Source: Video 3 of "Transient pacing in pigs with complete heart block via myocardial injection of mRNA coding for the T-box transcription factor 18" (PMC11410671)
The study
The authors deliver synthetic mRNA coding for TBX18, an embryonic T-box transcription factor, to heart muscle cells in culture and to the hearts of rodents and pigs, and test its effects on electrical activity.

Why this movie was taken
It is part of the in vitro electrical tests. Monolayers of neonatal rat ventricular myocytes were transfected with TBX18 mRNA, loaded with the voltage-sensitive dye FluoVolt and optically mapped 2–3 days later while electrically paced. A companion movie (Video 2) shows control monolayers given firefly luciferase (fLuc) mRNA. Three rows are labelled 1 Hz, 2 Hz and 3 Hz, the pacing rates. On the left is a round map in black, red, orange and white that shows the dye signal (membrane voltage); no colour scale is given. On the right is a plot area for a signal trace against time in seconds. Each axis covers about 3 s, with different starting values. Where the trace is measured, whether the rows play together or in turn, and the spatial scale are not stated.

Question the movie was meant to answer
How does the electrical signal travel across TBX18-transfected monolayers at each pacing rate?

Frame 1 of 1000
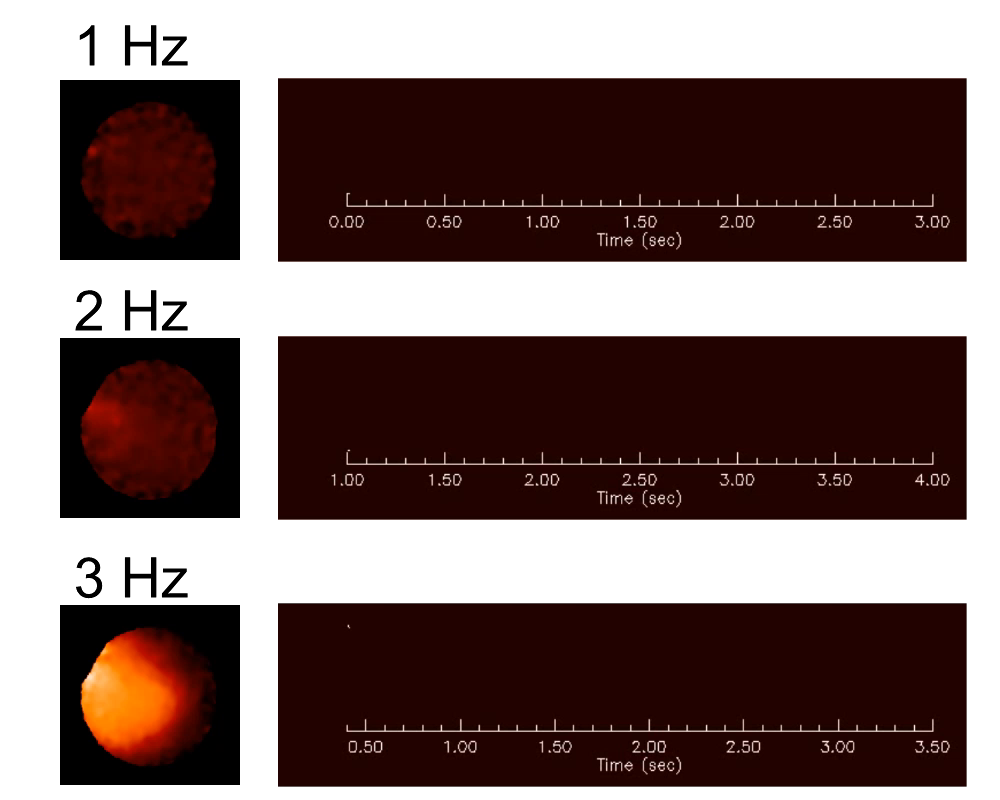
Neonatal rat ventricular myocytes in these monolayers form an electrical sheet. A paced cell opens its sodium channels and depolarizes, and gap junctions, largely connexin43, pass current to its neighbours, so the action potential spreads from cell to cell before potassium currents restore rest. In other work, adenoviral TBX18 pushes ventricular myocytes toward a sinoatrial-node-like state with less Cx43, and its monolayers conducted at about 3 rather than 17 cm/s (PMC6864514). Pacing at 1, 2 and 3 Hz tests whether these cells still capture and conduct each beat as the cycle shrinks from about 1,000 to 333 ms; any effect of TBX18 must be judged against the fLuc control.

The three monolayers start in different phases. At 1 Hz the cells are at rest, with uniformly low FluoVolt signal. At 2 Hz they are near rest, with a faintly depolarized patch at one margin, probably the last of a repolarization. At 3 Hz about 60% of the sheet is still depolarized, most strongly at the corresponding margin, while the opposite side is near rest. The signal grades off softly over a wide band, unlike the sharp edge of an upstroke, so these cells are more likely recovering toward that margin than launching a wave from it, although one frame cannot prove it. The traces have barely begun, so capture cannot yet be judged.

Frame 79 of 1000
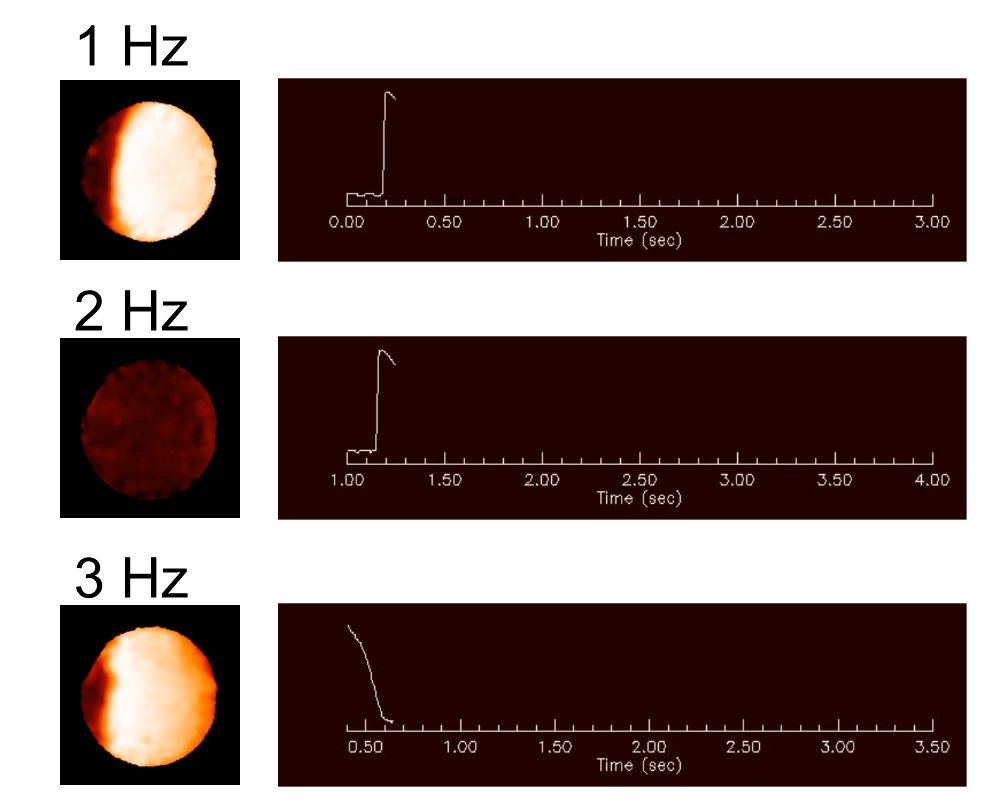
The 1 and 3 Hz myocytes are carrying a paced impulse across the sheet, starting from the margin opposite the one that stayed depolarized longest in the opening frame. The 3 Hz cells first finish repolarizing, and their signal shrinks back to that last edge before new excitation arises on the far side of the sheet. Cells recover in roughly the order they fired, so the last-activated edge is last to rest. The faint 2 Hz patch also fades, and that sheet is at rest, with its first cells only beginning to depolarize.

At 1 and 3 Hz, sharp, continuous fronts have reached about 85% and 95% of the cells, showing working sodium current and coupling. The 3 Hz front advances less per frame and begins only about 0.05 s after its sheet returns to rest; incomplete sodium-channel recovery could slow it. Its earliest-activated cells are already dimming as they begin to repolarize.

The 1 Hz trace rises with its front, but the 2 Hz trace rises while its map is silent and the 3 Hz trace falls during activation, so those two cannot time the fronts.

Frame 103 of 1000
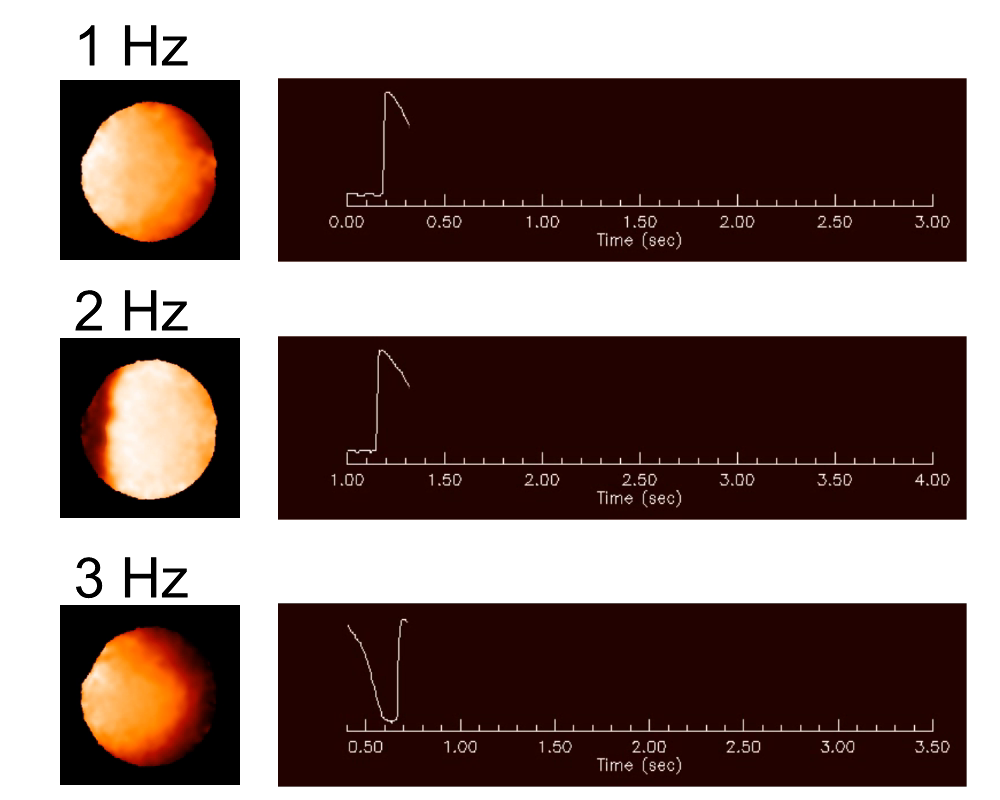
All three sheets have now captured and conducted a beat from the same margin, and the 1 and 3 Hz sheets have moved on to recovery. The last far-side cells fire there, then the first-activated margin loses FluoVolt signal first and recovery follows the path of excitation. This is expected when potassium currents repolarize cells after roughly similar action potential durations.

The 3 Hz cells near the origin are already close to rest, while their 1 Hz counterparts remain partly depolarized. The 3 Hz wave started about 0.04 s earlier, and half-amplitude durations at the origin are nearly equal (about 0.13 s), so the head start is enough to explain the difference without a shorter action potential.

The 2 Hz sheet leaves rest abruptly: a broad patch fires almost together, perhaps captured directly by the stimulus, then a continuous front covers about nine-tenths of the cells. Early ripples in the front smooth out without block, suggesting effective gap-junction coupling.

The 3 Hz trace rises as the very last cells fire, so it may report a late-activated site; the 2 Hz trace still mismatches its map.

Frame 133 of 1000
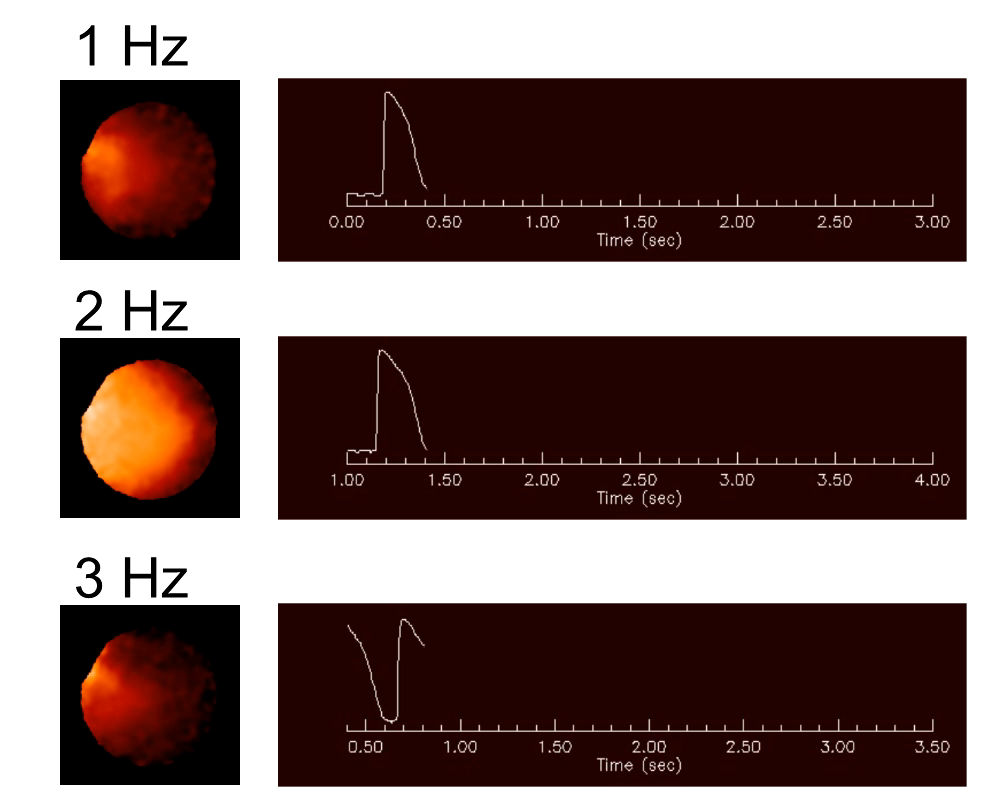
The cells are completing a paced beat: sodium channels inactivate, calcium current wanes, and potassium currents, probably mainly transient-outward and delayed-rectifier, return them to rest. At 1 and 3 Hz, recovery sweeps away from the pacing side as a broad gradient, since repolarization takes far longer than the upstroke. The cells still depolarized in both sheets sit at the far margin, where the front arrived last, so activation order probably explains this patch better than a local defect.

At 2 Hz, the last far-margin cells fire just as the origin begins losing FluoVolt signal. The excited zone therefore briefly spans nearly the whole sheet, leaving little recovered tissue for re-entry. Recovery then follows the same path, with no block or new focus.

The 1 Hz trace suggests an action potential of about 0.2 s and fits its map. The 2 Hz trace reaches baseline too early. The 3 Hz trace stays high although most cells have recovered, which a late-activated far-margin site would also do, since those cells are still depolarized. If the traces come from different sites, their durations should not be compared between rates.

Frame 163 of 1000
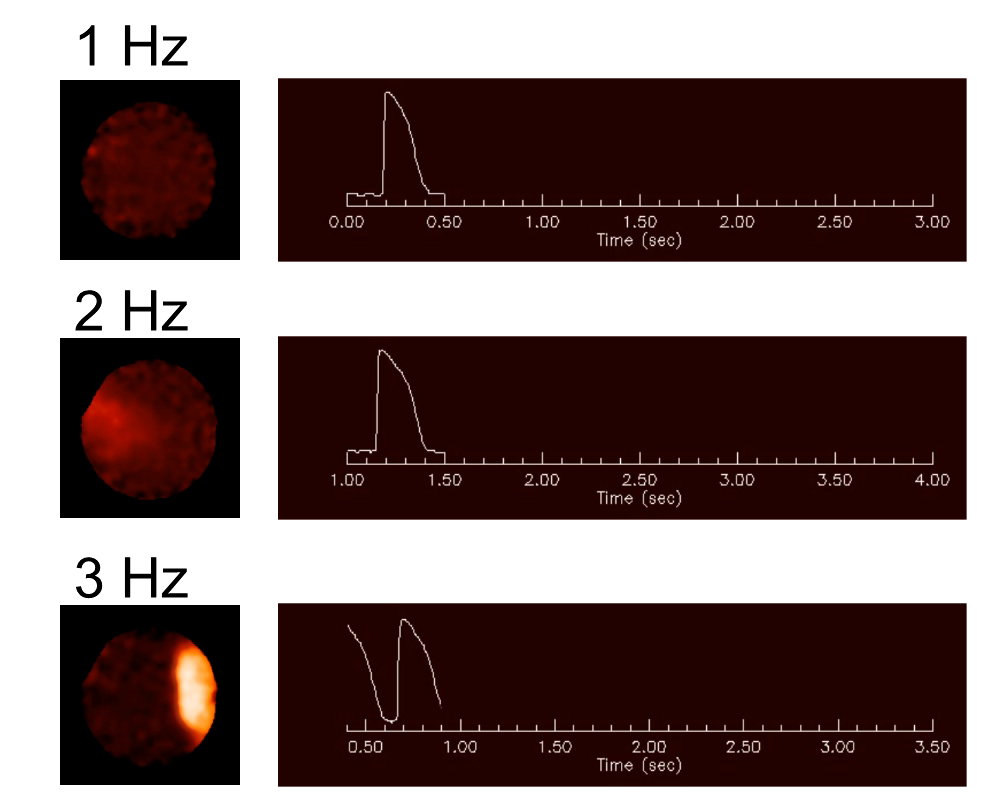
The 3 Hz sheet has recovered completely and captured its next stimulus. After the last depolarized cells at the far margin repolarize, FluoVolt signal stays low everywhere for a short diastole. A broad band of cells then fires at the same pacing margin as before, almost at once; direct stimulus capture and very fast local spread would look alike here. The smooth inner edge borders resting tissue. Cells at this margin had been close to rest since well before the far side recovered, so incomplete sodium-channel recovery now seems a weaker explanation for slow conduction near the origin than I suggested earlier.

The 2 Hz cells repolarize as a shrinking wedge toward the far margin, where only a weak signal remains, without block or re-excitation. The 1 Hz sheet is back at rest and its trace is flat, so no spontaneous beat or diastolic ramp is visible, though this window is too brief to exclude TBX18-induced automaticity.

The 3 Hz trace still falls while its map is quiet, confirming their mismatch.

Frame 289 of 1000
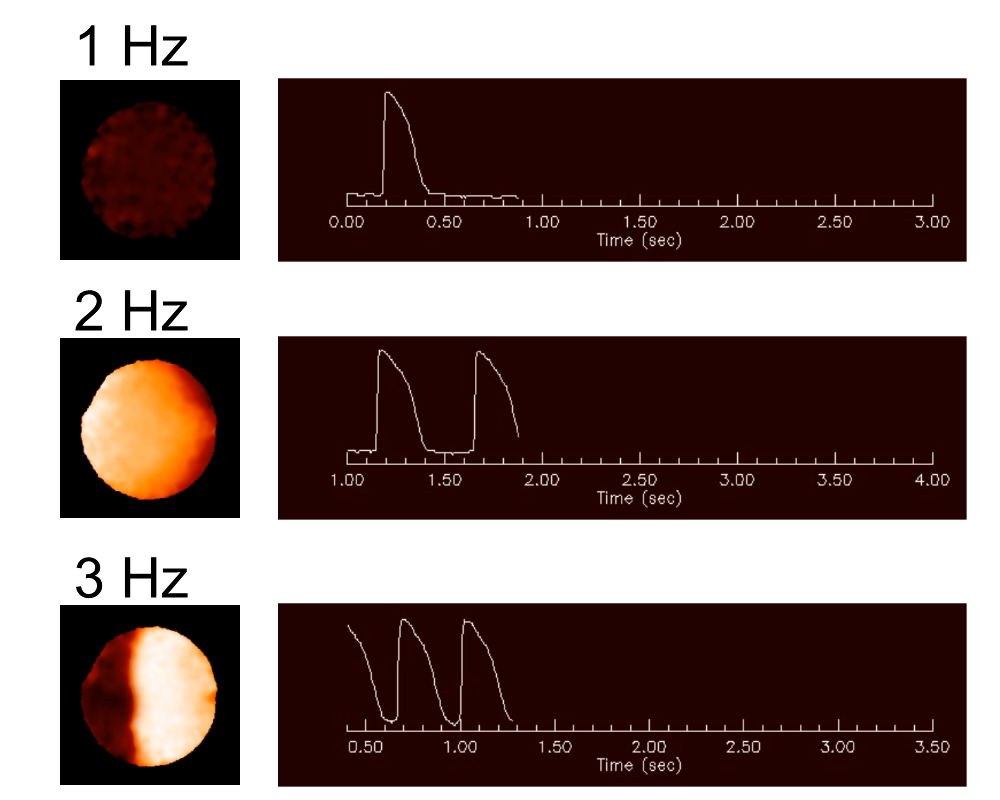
The myocytes now show one-to-one capture at 2 and 3 Hz. The 2 Hz sheet rests for a long diastole, then fires again from the same margin. The 3 Hz sheet completes one beat, recovers toward the far side and launches another wave, now past midway. Their traces repeat about every 0.50 and 0.33 s with similar peaks, supporting capture at these rates despite their phase mismatch with the maps.

Both fronts stay continuous, so sodium current and gap-junction coupling still support conduction. At 3 Hz the sheet has only about 0.05 s when every cell is at rest, and its trace almost no flat diastole, because repolarization fills most of the cycle. The 3 Hz front is slower than the 2 Hz one: in the first complete beats seen here, it takes about 0.10 s to cross the sheet against 0.085 s, and most of the extra time falls in the middle third. Incomplete sodium-channel recovery after a short diastole is a possible cause.

The 1 Hz cells stay quiet to nearly 0.9 s without an upward diastolic ramp. Any TBX18-induced pacemaker drive is therefore not evident here, although regular pacing could suppress it.

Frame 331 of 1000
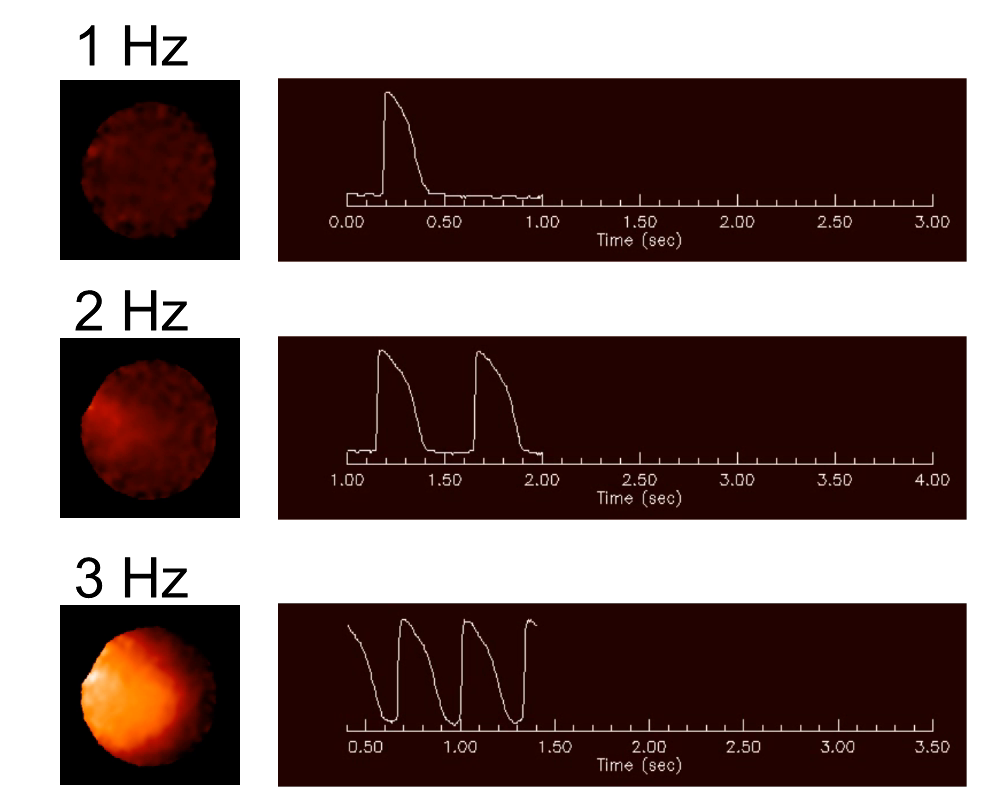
The 3 Hz myocytes finish conducting their beat, while the 2 Hz sheet returns to rest. By the trace clocks this takes about 0.12 s. The 3 Hz front crosses the remaining far-side cells at a nearly steady pace, so sodium-channel availability and coupling seem to hold up to the margin, which argues against extra slowing far from the pacing site. The origin begins repolarizing just before the last distal cells fire. The recovered zone then widens behind them, and those last-fired cells keep the strongest FluoVolt signal, as activation order predicts.

At 2 Hz, cells along the flanks recover before those on the central axis, leaving a wedge that fades to a faint far-margin patch, without re-excitation. Axis cells midway across fired no later than their flank neighbours, so longer action potentials explain it: about 0.22 s at 80% recovery on the axis against 0.165 s at the flanks. Whether that is a real difference in ionic currents or a rim or contraction effect on the signal is not shown.

The 3 Hz trace again rises as the last cells fire, partly reviving my late-site explanation. The 1 Hz cells remain flat to 1.0 s, with no spontaneous beat.

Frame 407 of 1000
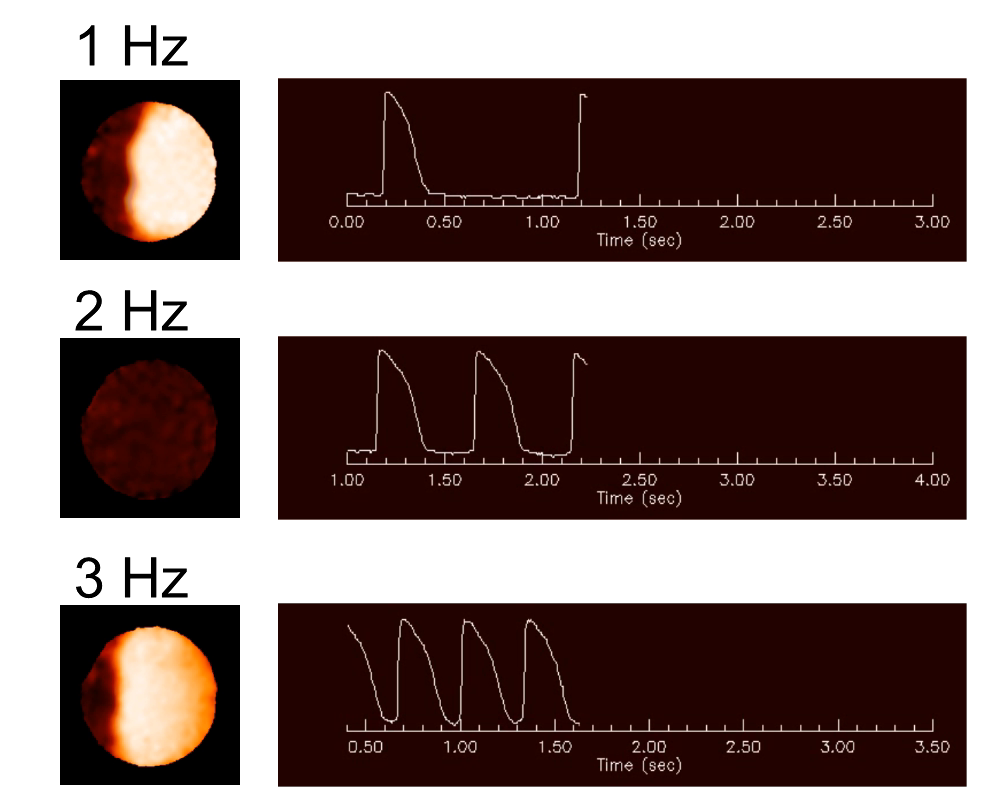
The 1 Hz myocytes now capture their second stimulus, completing one-to-one capture at all three rates. Their trace stays flat until a steep upstroke about 1.0 s after the first, without the slow diastolic depolarization expected of pacemaker cells, so the stimulus probably triggered this beat. The front starts at the usual margin and has crossed about two-thirds of the sheet, in reasonable agreement with the trace.

At 3 Hz, a far-margin patch repolarizes last, and its faint residual signal has barely faded when the pacing side fires again. This new wave has now crossed about three-quarters of the way with a smooth front. Conduction delay gives the far-margin cells about 0.10–0.15 s of recovery before it reaches them. Over the middle third of the sheet the 3 Hz wave takes about 0.045 s, against about 0.03 s for the 1 Hz wave, so conduction there is slower at the faster rate, perhaps from incomplete sodium-channel recovery.

The 2 Hz cells rest in the map while their trace shows a third beat, so the phase mismatch persists.

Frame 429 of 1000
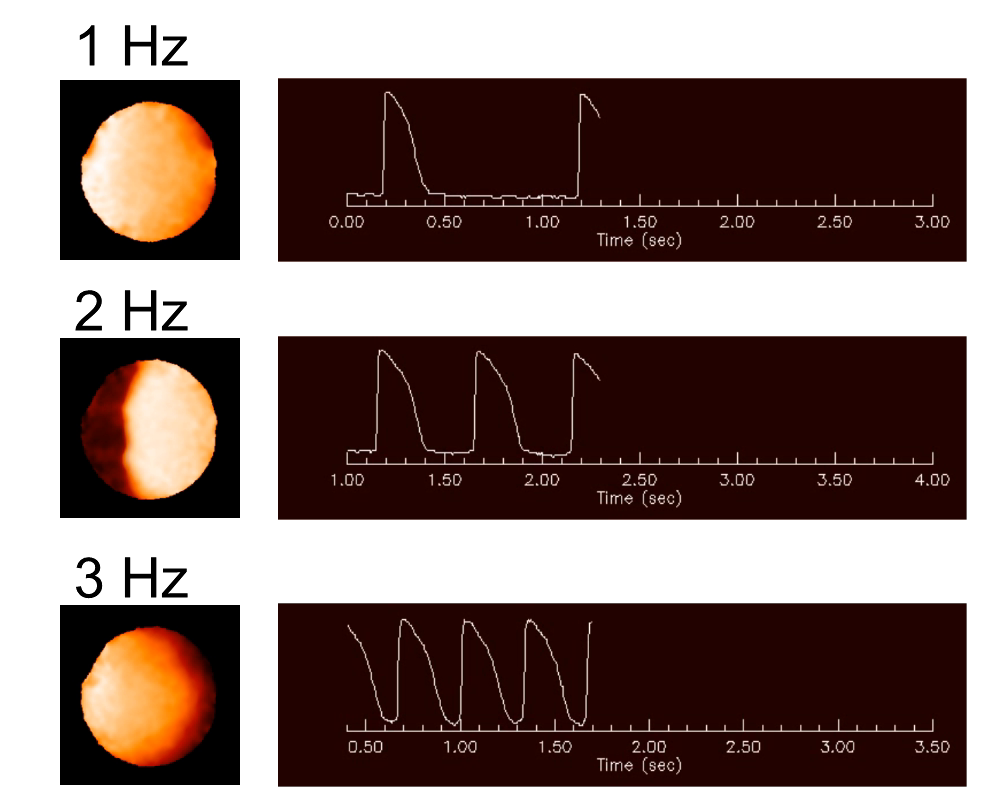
The 1 Hz and 3 Hz myocytes finish their beats and turn to recovery while the 2 Hz sheet captures its next stimulus, all in about 0.07 s by the trace clocks. At 2 Hz, cells at the usual margin depolarize abruptly and the front covers nearly three-quarters of the sheet. Its slight undulation resembles the 1 Hz front's at a similar position. Fixed differences in cell alignment or coupling could produce this, and perhaps the same dish was mapped at each rate.

The 3 Hz front takes about 0.046 s to cross the far third, against 0.040 s at 1 Hz, a smaller gap than in the middle third; the whole crossing takes about 0.10 s against 0.076 s. Soon after the last cells fire, the 3 Hz origin has repolarized further than the 1 Hz origin. The 3 Hz origin fired about 0.035 s earlier in this beat, which accounts for its lead without a shorter action potential. The late 3 Hz cells also look slightly less strongly depolarized, although signal scaling is unknown.

The 3 Hz trace again rises as these cells fire, which fits a late-activated recording site; the 2 Hz trace still mismatches.

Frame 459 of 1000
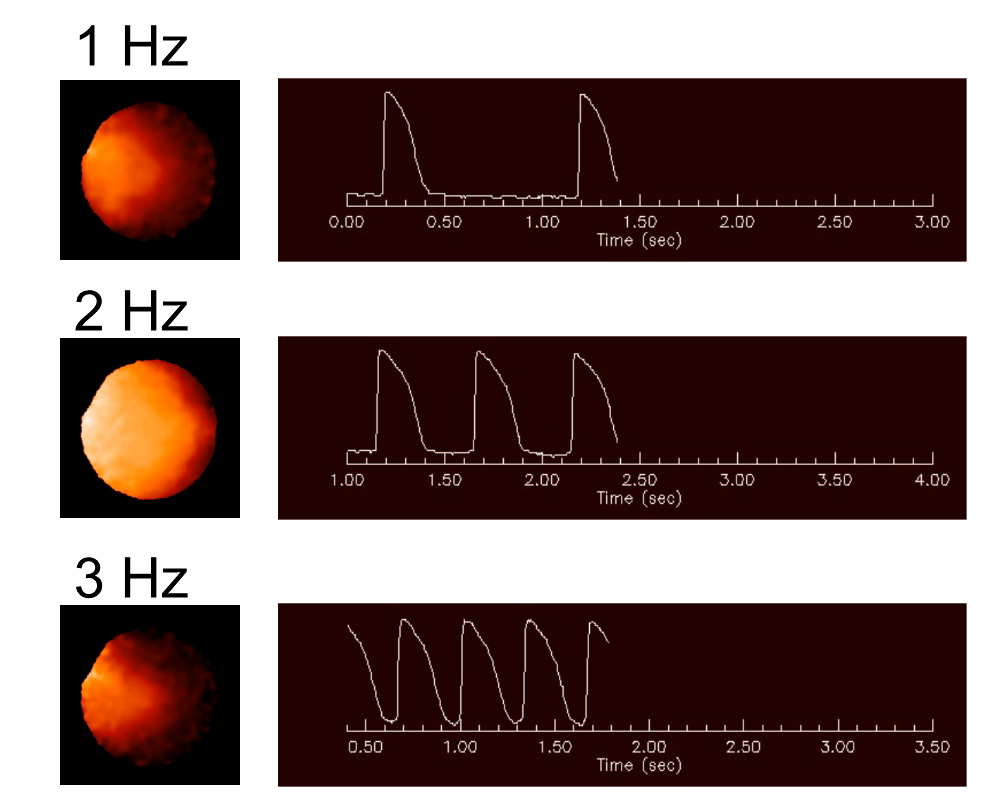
The sheets are in two phases of the same beat. At 2 Hz, the myocytes complete excitation: the front crosses the remaining third in roughly 0.05 s by the trace clock, and a small group on one side of the far margin fires last. The pacing side then begins to repolarize, so nearly the whole sheet is briefly depolarized together.

The 1 and 3 Hz cells are well into repolarization, presumably as potassium currents outweigh fading calcium current. Recovery moves away from the pacing side, and the flanks again lead the central axis, as they did at 2 Hz. The strongest residual FluoVolt signal lies close to the spot on the far margin where the 2 Hz cells fired last, so late activation can explain much of it. This shared pattern strengthens the single-dish idea, or at least argues for stable tissue structure.

The 3 Hz sheet leads the 1 Hz sheet in recovery by about 0.02 s at its median cell, about as much as it led in activation. Action potential duration is therefore essentially the same at the two rates. No block or re-excitation appears.

